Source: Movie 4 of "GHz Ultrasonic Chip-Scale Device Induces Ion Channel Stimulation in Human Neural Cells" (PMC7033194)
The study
The authors apply 1.47 GHz ultrasound from a silicon chip with aluminium nitride transducers to human SH-SY5Y neuroblastoma cells, treated with retinoic acid for 48 h towards a neuron-like state, and image calcium.

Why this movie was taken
It is a control for electrical effects. Transducers are only on the chip face away from the cells, so the cells face a surface without electrodes. The reported drive for this condition is 0.3 W/cm². Cells on a glass coverslip are loaded with Fluo-8 AM (greyscale, brighter when intracellular calcium rises) and imaged through a 10X objective at about 45 frames per second. It is one raw, cropped region with a few cells, shown at 8X speed. Labels mark prestimulus (about 20 s), stimulus (20 s of continuous ultrasound in the protocol) and poststimulus. There is no clock or scale bar.

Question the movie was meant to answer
Does the calcium signal of cells on an electrode-free surface differ between before, during and after ultrasound, and in which cells?

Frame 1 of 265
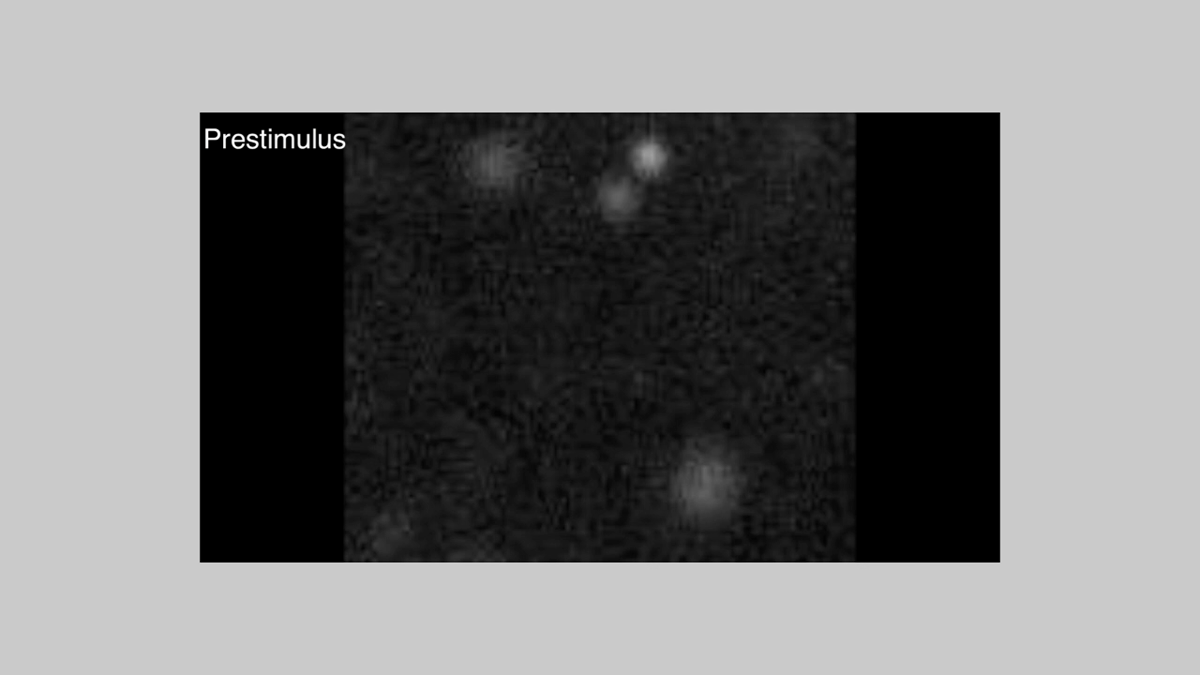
These SH-SY5Y neuroblastoma cells, pushed toward a neuron-like state by retinoic acid, are at baseline before any ultrasound. Cells like these normally hold cytosolic calcium near 100 nM, thousands of times below the level outside, because pumps in the plasma membrane and endoplasmic reticulum keep exporting or storing it. Calcium rises when channels open in the plasma membrane or when IP3 or ryanodine receptors release the store, and Fluo-8 brightens as it binds that calcium.

Four cell bodies stand out: two neighbours almost touching, a broader, dimmer cell beside them, and a large solitary one some distance away, with one or two barely detectable others. The smaller, compact member of the pair is brightest, but a single-wavelength dye cannot show whether it has more calcium, more dye, or simply a rounder, better-focused body. Each cell must therefore be compared with its own baseline. No neurites are resolved, so differentiation cannot be judged here.

The experiment asks whether gigahertz ultrasound alone can raise calcium, perhaps through membrane stress, streaming or mild heating, when no electrode faces the cells. A rise would argue against direct electrical stimulation, though not against heating. One frame cannot reveal spontaneous activity.

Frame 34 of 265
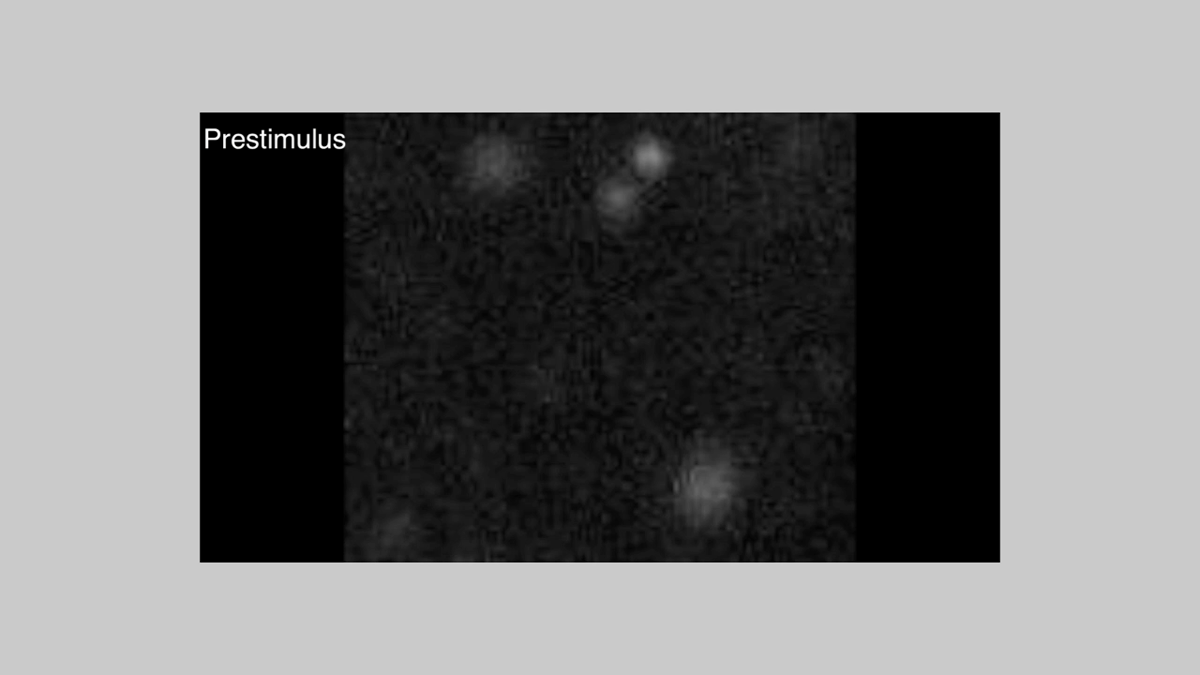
The cells show no calcium rise through this stretch of the prestimulus period, but their dye signals do not all stay level. The large solitary cell holds its Fluo-8 signal within a few percent, so calcium leaking in there is probably balanced by export and by uptake into the endoplasmic reticulum. The touching pair fades smoothly from the first frames: the compact member loses about a sixth of its signal and its partner about a tenth, and the broader cell loses perhaps a twentieth. The pair members stay as sharp as before, so defocus is unlikely. A steady fall that starts before any stimulus fits bleaching or dye leaking out of the cells better than a regulated fall in calcium, although one dye cannot exclude that.

No transient is apparent here, either in one cell or shared between the touching neighbours. Small or very brief events could still hide in this dim signal. The fading means that each cell must be judged against its own downward trend: a flat signal could already hide a small rise in calcium. The faintest bodies remain too close to background to judge in single frames.

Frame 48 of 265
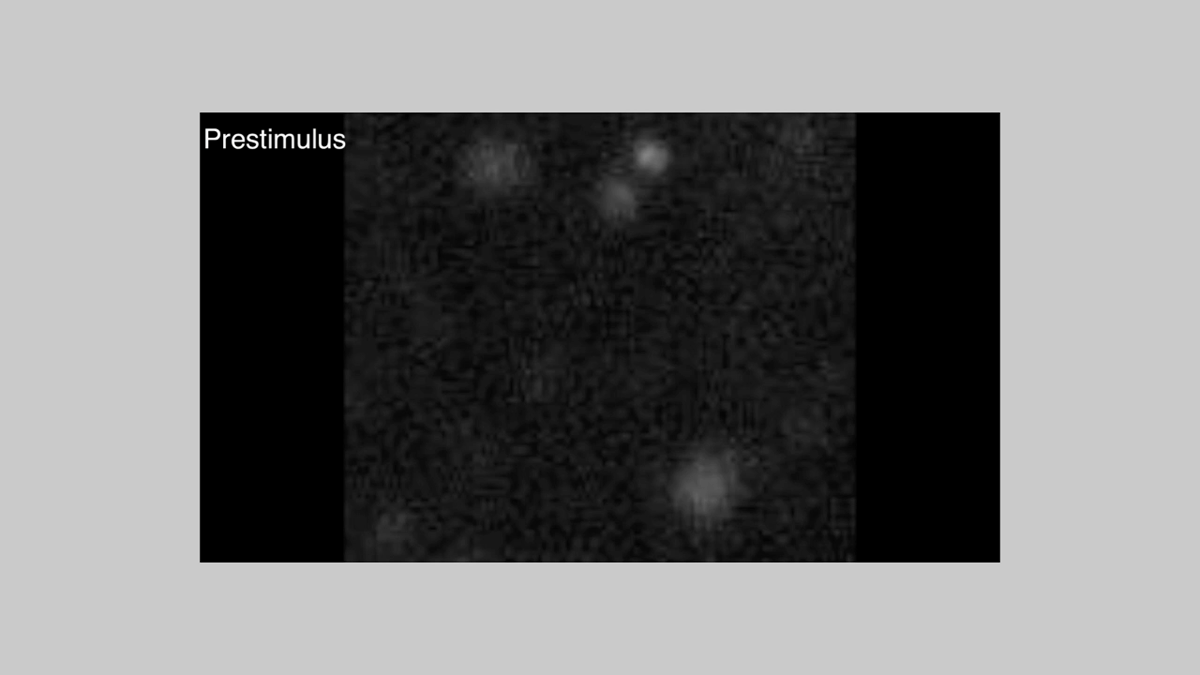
A faint cell, about two cell widths from the large solitary one, has just switched on its calcium signal, before the stimulus label appears. It was almost indistinguishable from background until about frame 45, then brightens within two or three frames, roughly 1 s, to a dim but distinct body. Such a quick start suggests a burst of store release or channel opening inside one cell. Because it begins about 1 s before the label changes, it is probably spontaneous, though the label may not mark the true onset to better than a second or so. A floating body coming into focus is another possibility at this signal level.

The four brighter cells show no rise. The solitary cell and the broader neighbour hold their levels within the flicker, and the touching pair continues its slow fade, so that decline is not a response. The burst therefore stays in one cell so far. It matters for the experiment because it shows that this field can produce a calcium event without an evident trigger, so a later rise cannot be assigned to ultrasound by timing alone.

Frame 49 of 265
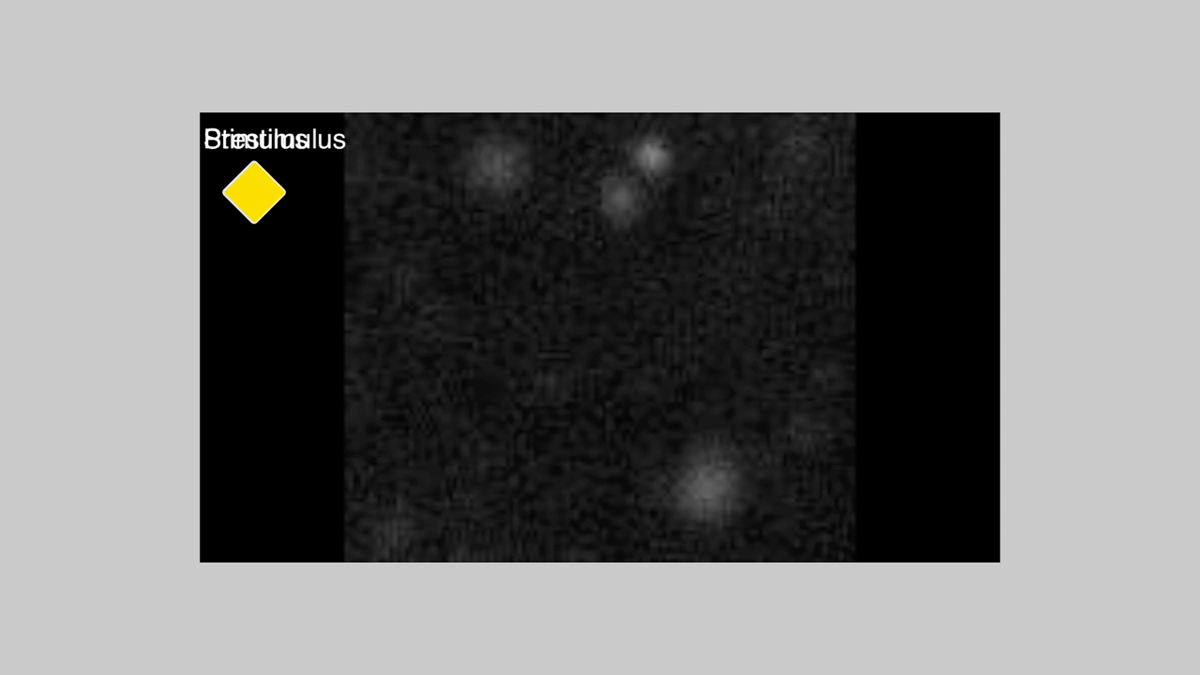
The ultrasound period is just beginning, and the four brighter cells have not visibly changed their calcium. The solitary cell and the broader neighbour keep their resting Fluo-8 levels, and the touching pair differs from the previous frame only by flicker. The faint cell near the solitary one stays lit at about the level it had just reached, so its burst was already under way and shows no jump at the label. The prestimulus and stimulus labels overlap here, so the exact onset is uncertain. If the prestimulus lasted about 20 s, neighbouring frames are roughly 0.4 s apart, and the cells may have had only a fraction of a second of ultrasound.

This therefore cannot count as a lack of response. Cultured cortical neurons under much stronger, lower-frequency focused ultrasound begin to raise calcium after about 200 ms and peak at about 1.7 s (PMC8789820), while IP3-driven store release often takes seconds, and effects of warming would build up as heat accumulates.

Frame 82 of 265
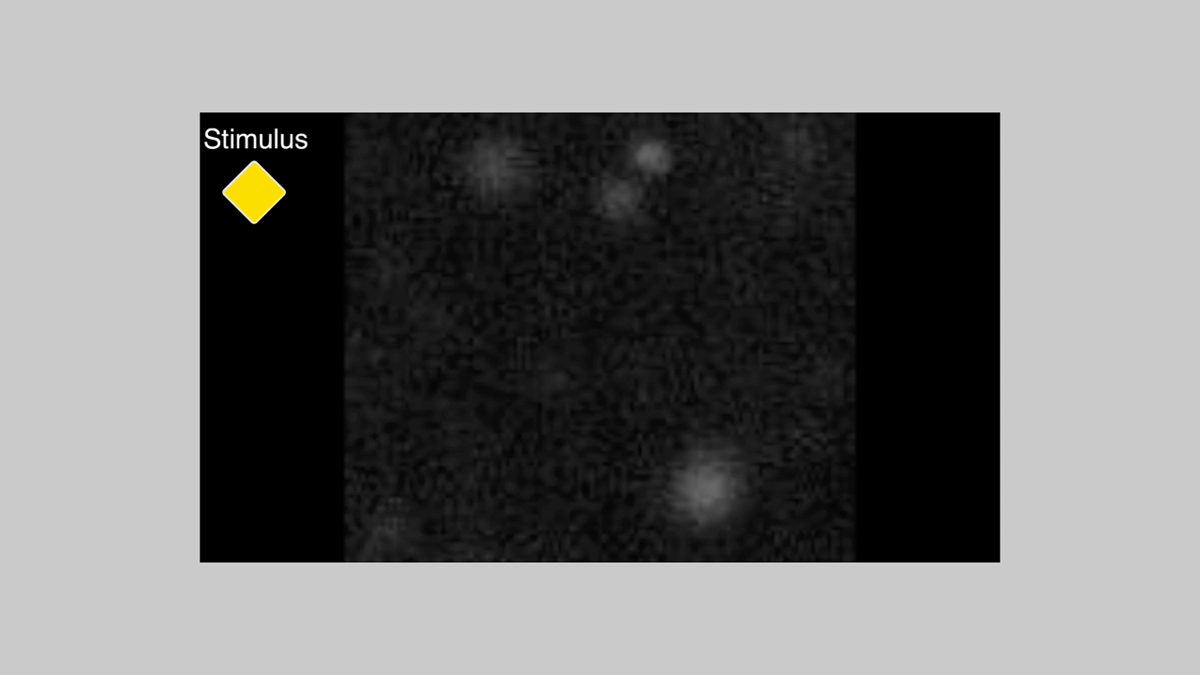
The large solitary cell is now raising its calcium during the ultrasound. Its Fluo-8 signal was flat before the stimulus, turns upward within about 3 s of the label change, and is nearly a fifth above baseline after about 14 s. The climb is slow and steady, unlike the near-immediate responses of cortical neurons to focused ultrasound (PMC8789820). It suggests a small excess of entry or store release over removal that builds with time, which a modest channel leak, IP3 signalling or mild warming could each produce. It is no longer outshone: the compact pair member keeps fading and the solitary cell has become the brightest in the field.

The faint cell near it behaves differently, peaking about 4 to 5 s after the label and then fading towards background, as a transient being cleared by pumps. Because its burst began just before the solitary cell turned upward, a messenger such as ATP passing between them is possible, and so is coincidence. The broader cell shows no rise. The pair's loss follows its earlier trend, so ultrasound has not raised calcium there enough to outrun the fading, and a small rise could be hidden.

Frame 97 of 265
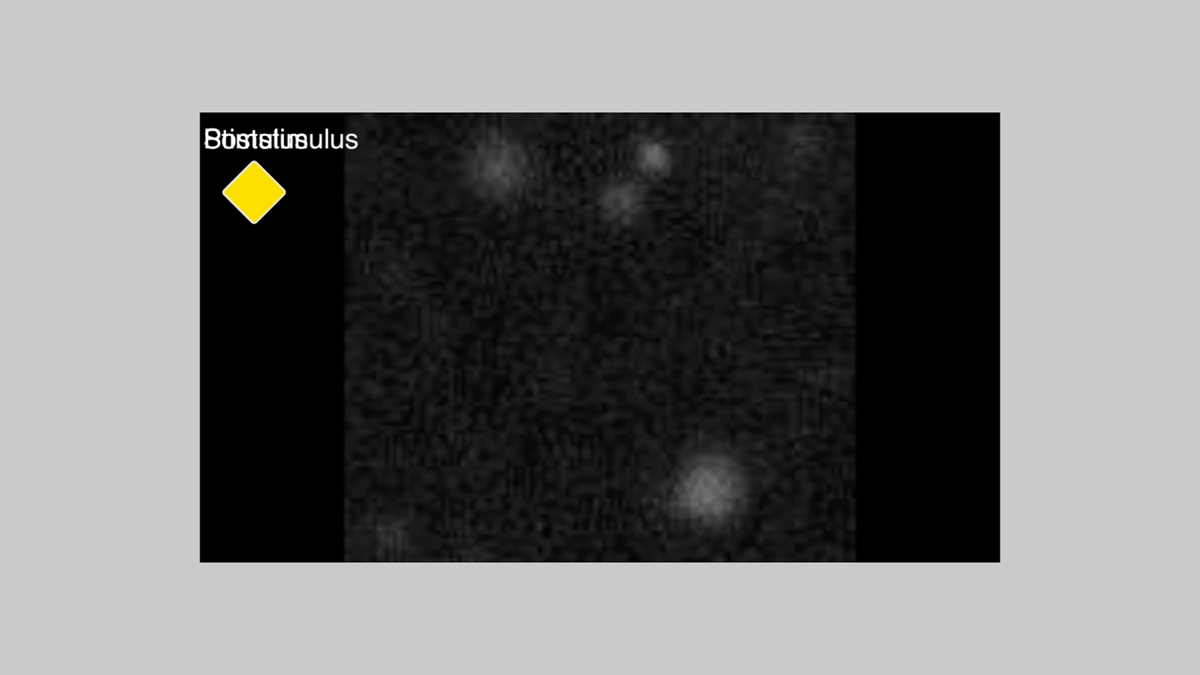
The solitary cell keeps raising its calcium to the end of the ultrasound, reaching about a quarter above its baseline. The 48 movie frames between the two label changes fit the 20 s protocol at about 0.4 s each, so its climb has lasted most of the stimulus without levelling off. A sustained ramp of this kind suggests that entry or store release keeps slightly ahead of the pumps. Warming, which also builds up while the transducer is on, would follow a similar course, so the shape alone does not identify the cause.

The faint cell near it has almost returned to background, so a burst that began around stimulus onset has been cleared while the ultrasound was still running. The transient therefore did not need the stimulus to stop in order to end. The broader cell may be starting to turn upward in the last few seconds, regaining a few percent that it had lost, but this is barely beyond the flicker. The touching pair goes on fading with no rise. Calcium handling is already different from cell to cell under the same ultrasound.

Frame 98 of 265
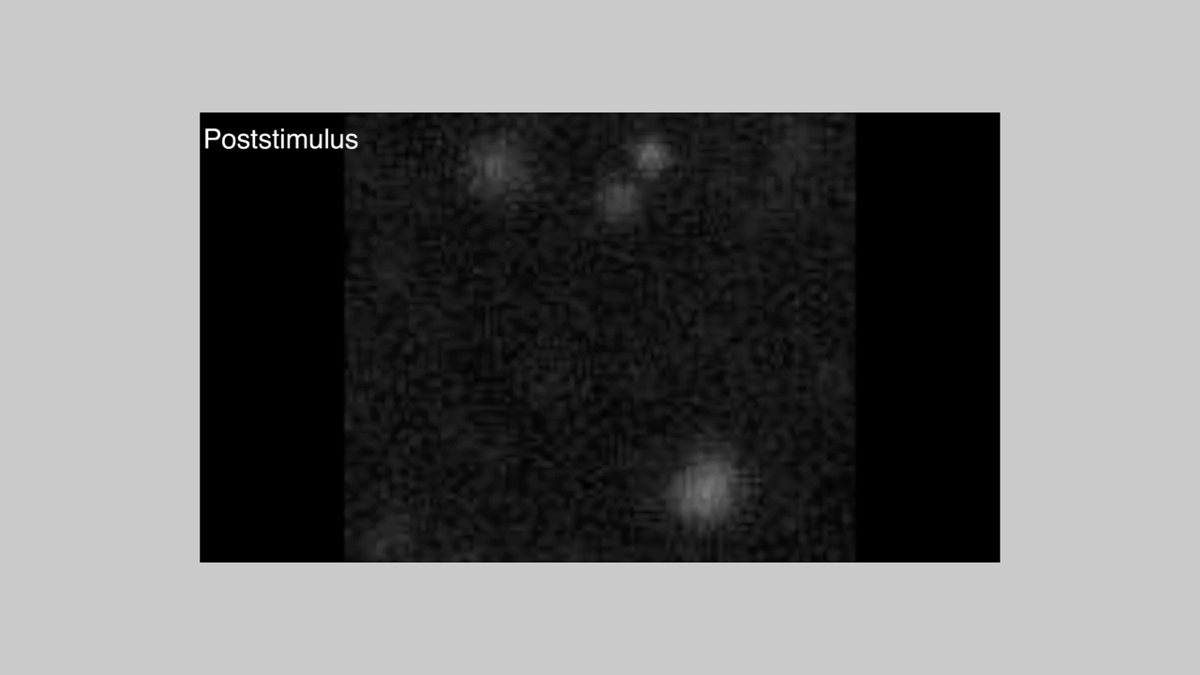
The cells have just come out of the ultrasound, and no cell answers the switch-off itself. Only about 0.4 s has passed since the label change. The solitary cell stays about a quarter above its prestimulus level, the broader cell sits at or slightly above the level it had during the stimulus, and the touching pair remains dim.

The lack of an abrupt drop in the solitary cell is informative. If its brightening had been a direct optical effect of the ultrasound on the dye or the image, it should have vanished as soon as the drive stopped. Its persistence fits calcium that is really raised, since cells usually need seconds to clear it. Heat would also take time to leave, so warming is not excluded. A slower fall, or a delayed release from the endoplasmic reticulum, could not yet be seen.

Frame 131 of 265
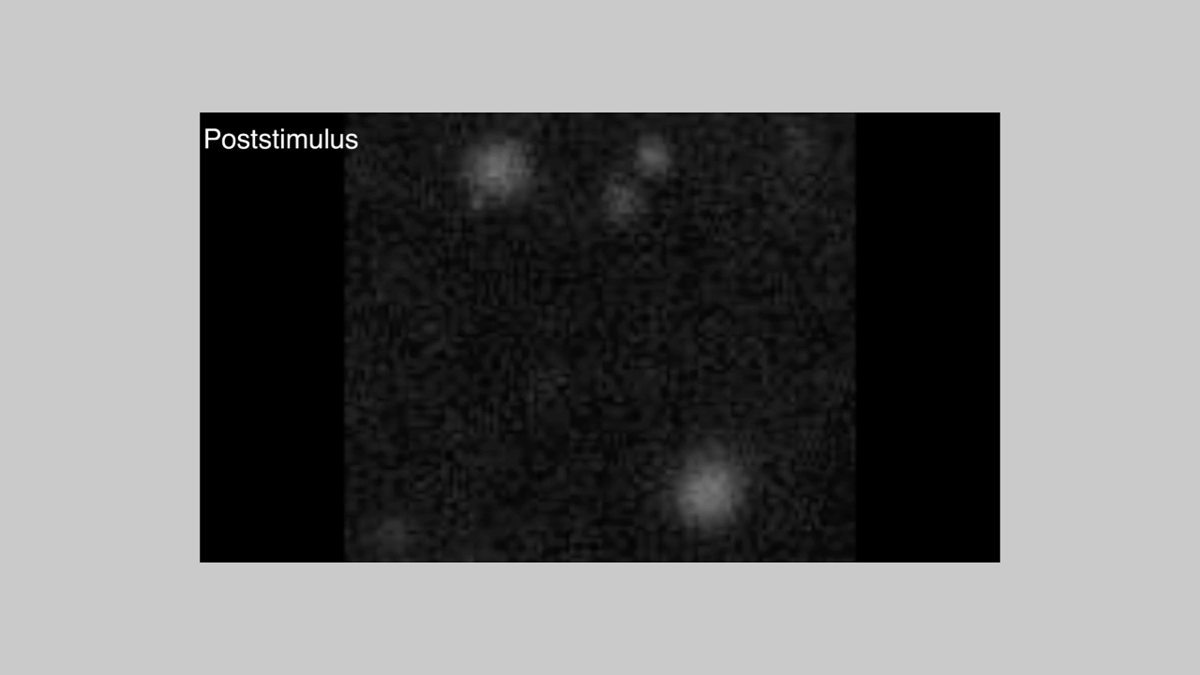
The broader cell is now raising its calcium strongly, the fastest change yet in any of the brighter cells. Its Fluo-8 signal climbs from about the moment ultrasound ends and stands roughly half above its prestimulus level about 14 s after switch-off, by the 0.4 s per frame estimate. The climb is slow at first and steepens at the end. The whole body brightens while the touching pair goes on fading, so a lamp change or shared refocusing would not explain it. A speck now at the cell's edge drifted in from clear medium, so it is debris rather than a bleb.

An accelerating rise suggests that calcium is reinforcing its own release, as IP3 and ryanodine receptors can do, or that entry is growing. Its timing could mean a slow after-effect of ultrasound, through messenger build-up or membrane stress, or a spontaneous transient that happened to fall here.

The solitary cell, which began to climb during ultrasound, edges up only a little further, to about a third above baseline, and is levelling off. Two cells now carry raised calcium on different schedules, and it has not visibly spread to the pair.

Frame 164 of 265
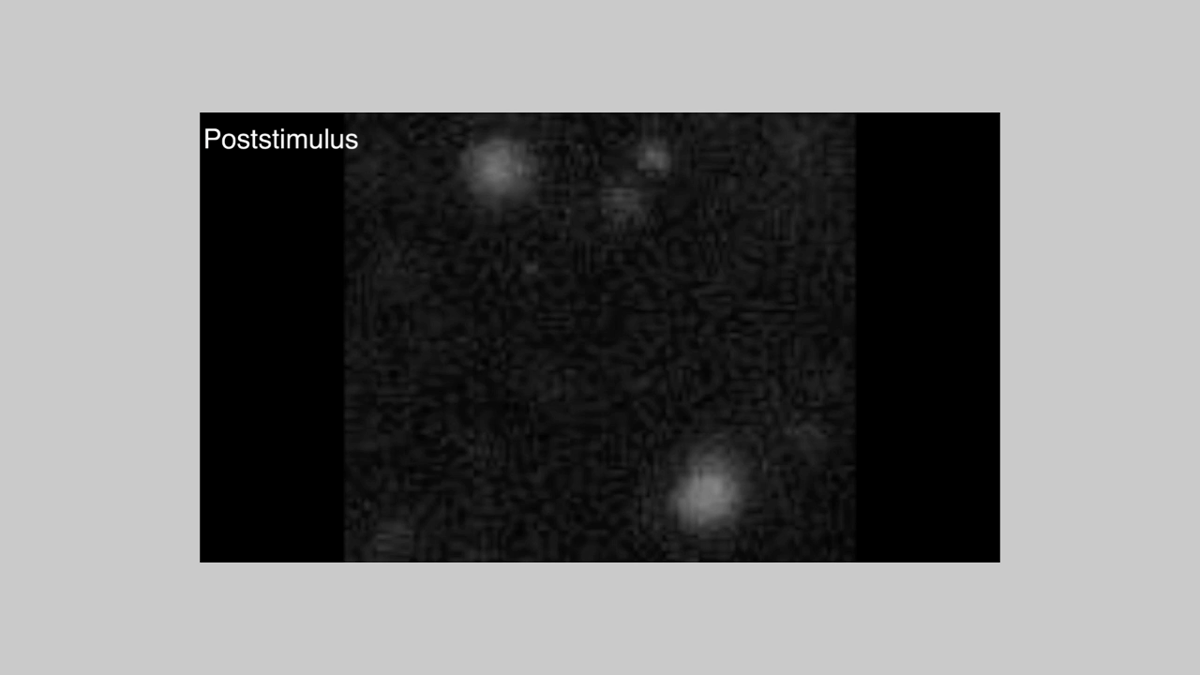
The broader cell reaches the top of its calcium transient in this interval. Its Fluo-8 signal rises to nearly twice its prestimulus level about 22 s after switch-off and has begun to slip by 28 s. A rounded peak lasting several seconds suggests that entry or store release kept pace with the pumps briefly, and that removal is now gaining.

The solitary cell starts a second climb, from about a third to about 60% above baseline, so its calcium is rising as the broader cell's turns over. The faint cell near it also lights up again, to about three quarters of its first peak. This second rise comes without ultrasound, which supports the idea that the faint cell generates transients on its own, and as in its first burst it coincides roughly with a climb in the solitary cell. Signalling between them is possible, but two coincidences do not show it.

The touching pair keeps fading, so a brighter lamp cannot explain the rises. The speck at the broader cell's edge has drifted steadily away while the cells stay put, as debris carried by slow flow would.

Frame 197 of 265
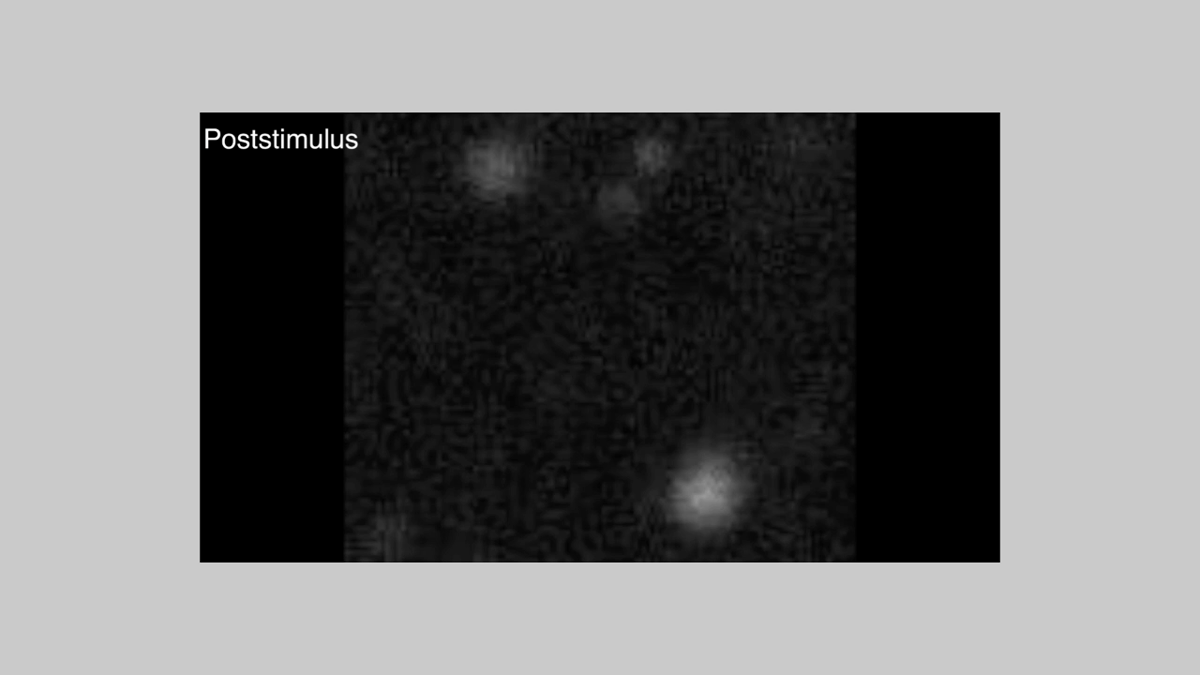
The broader cell is clearing the calcium it had gained. Its Fluo-8 signal slips down gradually, without a sudden drop, and by about 42 s after switch-off it is only about a third above its prestimulus level, having lost more than half of its gain. Export by plasma membrane pumps and exchangers, with uptake into the endoplasmic reticulum, has probably begun to outpace entry or release. A rise, a peak and then a decline over tens of seconds argue against lasting membrane rupture, where calcium would be expected to stay high or dye to leak out for good. Recovery does not identify the trigger: a delayed ultrasound effect and a spontaneous transient could both end this way.

The solitary cell does the opposite and goes on climbing, to about 80% above baseline. The faint cell near it stays lit, and the touching pair keeps fading. Opposite trends in cells under the same light rule out a shared lamp or focus change as the main cause, and suggest separate control of calcium in each cell.

